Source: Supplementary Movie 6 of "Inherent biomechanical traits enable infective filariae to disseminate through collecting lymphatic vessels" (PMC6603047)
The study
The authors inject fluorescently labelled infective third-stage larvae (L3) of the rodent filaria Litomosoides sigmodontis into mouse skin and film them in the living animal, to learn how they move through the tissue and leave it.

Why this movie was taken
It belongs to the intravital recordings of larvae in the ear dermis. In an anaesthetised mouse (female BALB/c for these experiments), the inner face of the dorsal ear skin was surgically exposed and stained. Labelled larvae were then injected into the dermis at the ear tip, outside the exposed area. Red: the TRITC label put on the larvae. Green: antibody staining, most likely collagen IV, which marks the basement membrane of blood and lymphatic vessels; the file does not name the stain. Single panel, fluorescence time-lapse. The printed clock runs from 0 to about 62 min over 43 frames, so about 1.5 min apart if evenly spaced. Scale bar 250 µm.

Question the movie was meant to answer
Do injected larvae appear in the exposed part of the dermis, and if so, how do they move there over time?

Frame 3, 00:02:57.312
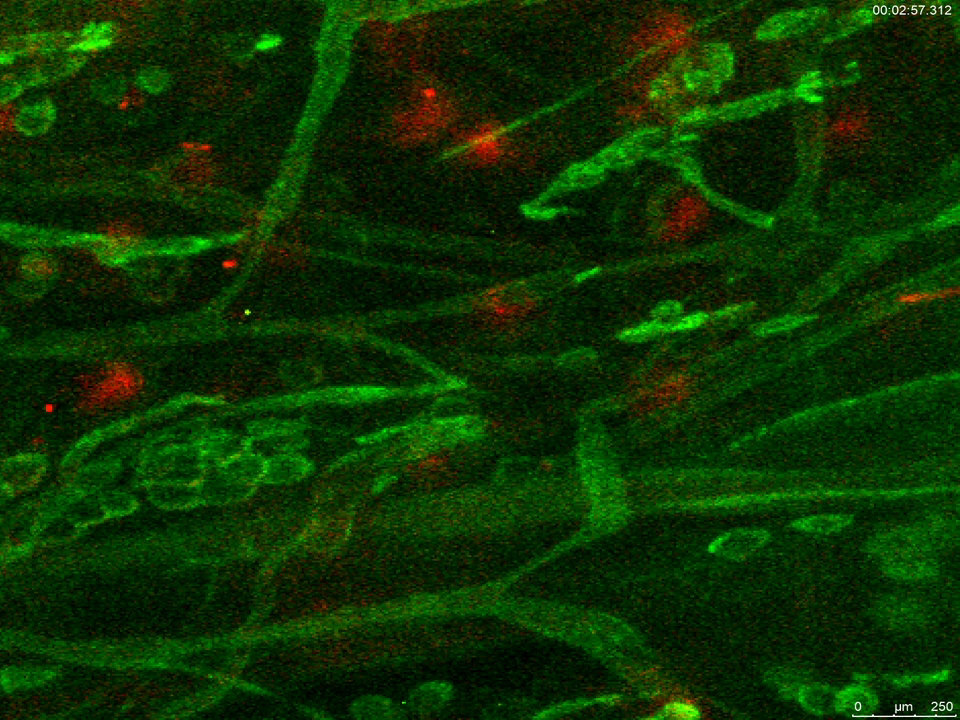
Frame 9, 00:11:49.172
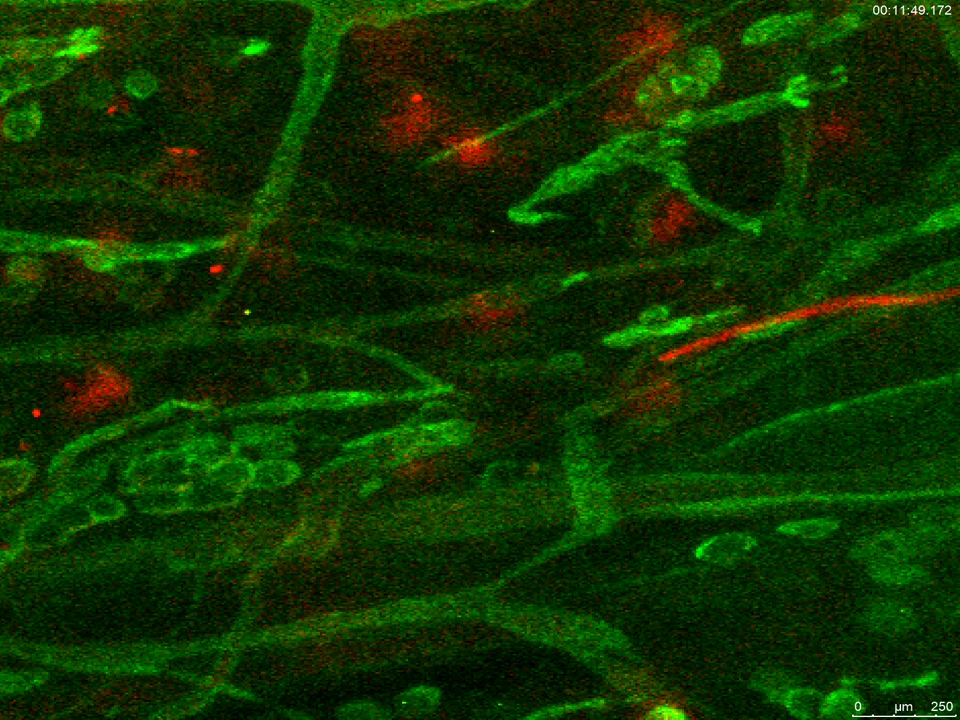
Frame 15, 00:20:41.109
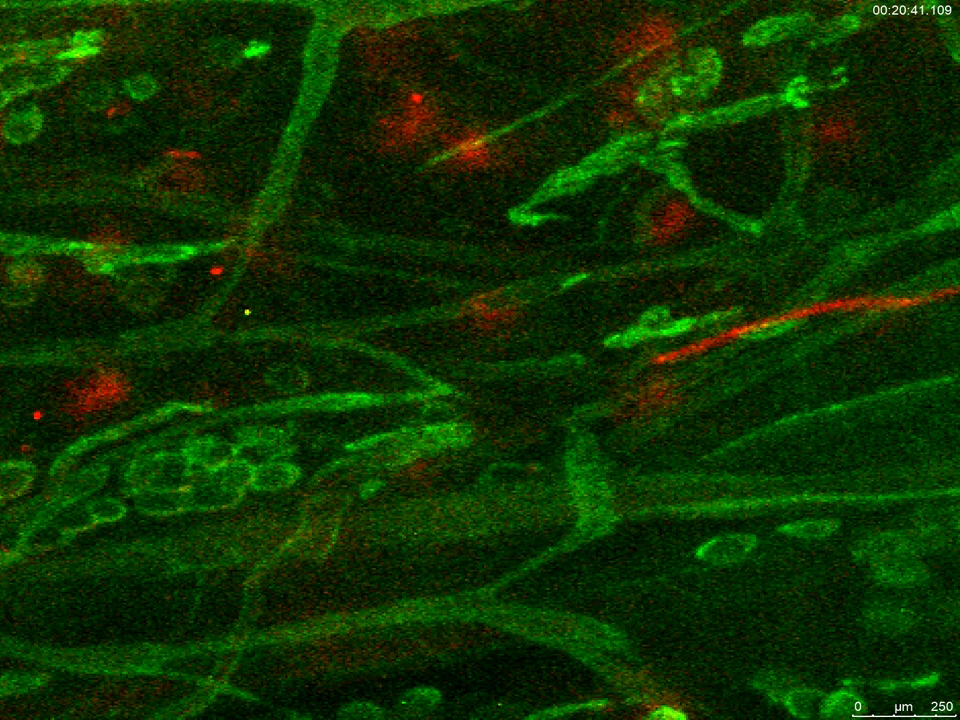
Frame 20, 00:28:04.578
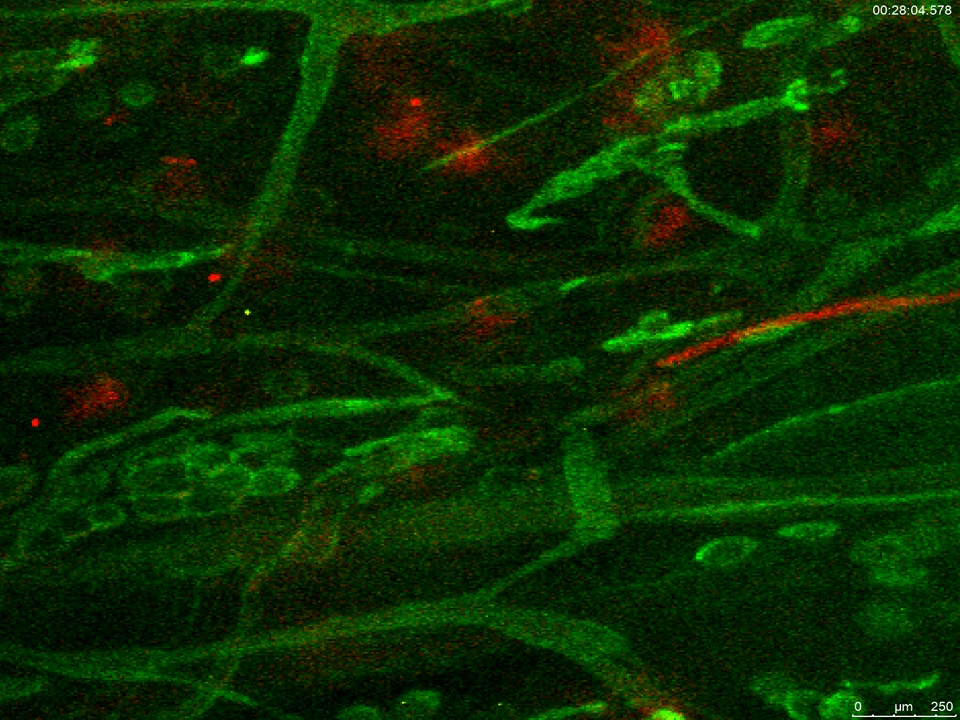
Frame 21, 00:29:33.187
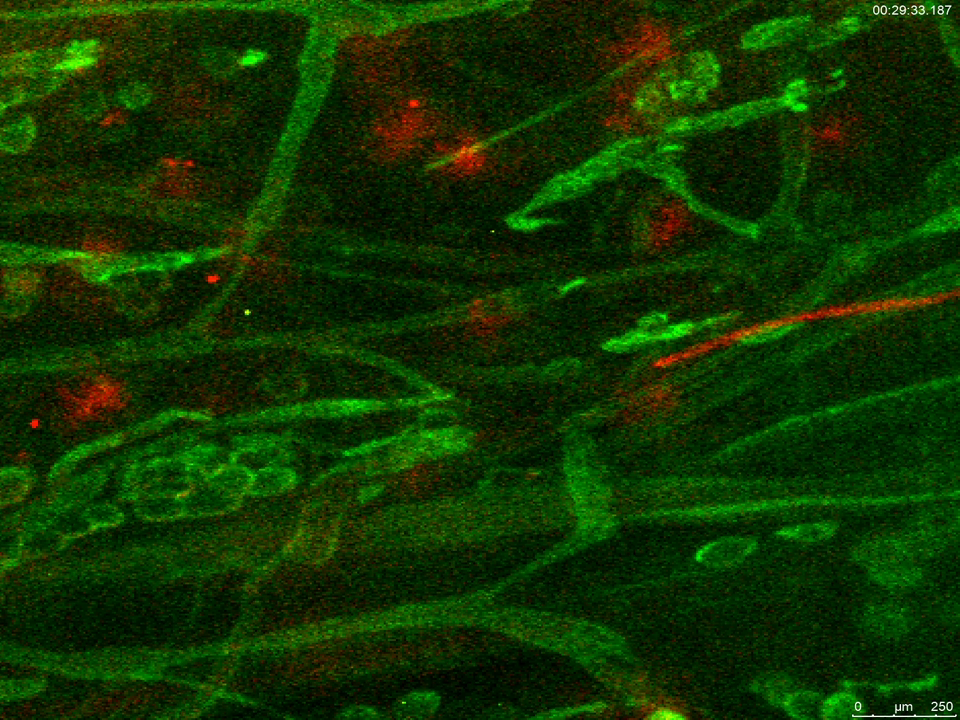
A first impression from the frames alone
Larva slows within minutes of entering the imaged dermis, then stays arrested for about 50 min. Seen: the leading end gains about 310 µm in the fastest 1.5 min (frames 3-4). It gains roughly half as much in the next interval, then moves in steps of about 50 µm, and then stays beside one segment until the end. The slowing begins as more of the body comes into the scanned field, and the larva never resumes crawling. Established: according to the notes, the authors' review file says imaging light could halt larvae, which moved again after a 5-min break. Inference: the stop could be a light-dose response of the worm's own behaviour. If so, migration speeds from such movies would be underestimates and the apparent resting site would be accidental. A block at the head, cooling or a normal rest between bursts fit equally well.

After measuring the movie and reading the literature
Stranded skin larva keeps bending behind its head
One parasitic worm larva moves into the filmed skin, slows to a near stop within about ten minutes, and then its front barely moves while its rear body goes on bending at intervals, so full paralysis by light is unlikely, although no test of light was made; the authors themselves published the film as a 'stranded' larva.

No dark break, light-dose change or temperature control exists for this film, so what stopped the larva is untested. What follows is one larva in one movie.

A labelled filarial larva enters the exposed ear dermis and slows sharply. After registration to the stained segment beside it, its visible length grows by 328 µm between frames 3 and 4 (about 222 µm/min), 124 µm in the next interval, then little, with two steps near 50 µm; it passes 700 µm by frame 10. The slowing is real, not tissue drift.

'Arrest' needs correcting. The tip creeps about 1 µm per minute over frames 12-41, part of which may be residual tissue deformation. The visible rear body keeps bending: its shape change exceeds 2 px in 12 of 34 intervals, against 0 or 1 of 34 in static phantoms carrying the movie's own noise. In the other 22 intervals it does not, and the front is at noise level throughout. Late activity is not significantly different from early activity (p = 0.44).

This disfavours simple paralysis by accumulating light, without excluding weaker light effects. The authors' halt-and-recover evidence concerns soil nematodes under continuous excitation without ascorbate; filariae were bathed in ascorbate, here with a frame about every 88.6 s. In Movie 4 one free larva swims for about ten minutes in the lit field, and in Fig. 3d a larva lingers by vessels to 40 min and is inside a collector at 43 min. Against my reading, one embedded larva in Movie 4 stays stationary, motion in Movie 2 falls by about half over hours, and dye phototoxicity to nematode motility is known. The microscope is a fluorescence stereomicroscope, so entering the picture probably does not mark the start of exposure (inference).

The paper already reports the event: the movie is titled 'Migratory filaria larva stranded in the dermis', for 2 h. Its text describes bursts between long lags with short head and tail movements, and Fig. 2b plots that staircase for another larva. The worry about underestimated speeds is weakened, because the reported velocity is for bursts, not time-averaged.

My conclusion: a published, ordinary burst and lag, ending in a live larva whose front hardly moves while its rear bends now and then. Whether tissue, cooling, anaesthesia, light or rest holds it cannot be told. The only addition is that count of posterior bending.

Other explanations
1. Light-dose halt as main cause: about 10-15%.
For: the authors saw soil nematodes stop under continuous excitation. Rhodamine B plus 30 min of white light lowered C. elegans motility to 0.80. The larva never resumes fast crawling in the film. In Movie 2 a crude motion index falls from 0.09-0.10 (frames 5-60) to about 0.05 (frames 200-510), which light, labelling, wear or bleaching could each produce. In Movie 4 one embedded larva stays stationary (frame difference mostly 0.014-0.056 of signal).
Against: the halt evidence concerns soil nematodes, imaged without ascorbate, at 0.25 s per frame; filariae were in 150 mM ascorbate, here at about 88.6 s per frame. Posterior bending shows no decline with exposure. In Movie 4 one free larva swims for about 10 min in the same illuminated field. In Fig. 3d a larva resumes after about 40 min of imaging. The microscope is a fluorescence stereomicroscope, so entry into the picture is probably not the start of exposure (inference). Partial impairment of propulsion is not excluded.
2. Physical block versus ordinary rest or probing: both are inside the best explanation and cannot be separated here; bending disfavours complete quiescence.
3. Cooling, anaesthesia or low interstitial flow: about 10%; the Methods passage read states no ear heating; no test.
4. False stop from drift or focus: rejected.

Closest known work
PMC6603047 (opened; source, nearest): same event, named as stranding, and the same burst/lag behaviour with 'head and tail movements' for other larvae. Left as new: only the count of posterior bending in this one larva. PMC6978462 (opened, passages): same species and label; larvae migrated in dermis for at least 8 h; TRITC chosen to limit phototoxicity; no arrested larva analysed in the passages read. PMC3581585 (opened, passages): ascorbate protected exposed-ear imaging for at least 12 h; immune cells, not worms. PMC4454604 (opened, passages): rhodamine B phototoxic to C. elegans motility; different worm, dye form and light dose.

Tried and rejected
First tip tracker mixed drift and noise into the tip; two scripts failed on indexing; replaced by ridge tracing on registered frames and a half-maximum tip. My first reading that bending is greater late than early is withdrawn (p = 0.44). Movie 4 overlap index (0.74-0.95) is disturbed by the crossing swimmer; the repeat does not establish bending of the stationary larva. Movie 15 frame-difference index does not detect the authors' stated halt cleanly and is not used. Movie 2 motion index falls by about half, so its 'still moving after hours' is by eye only and is no longer used against the light reading. Movie 9 red mask is dominated by fading background in frames 1-25.

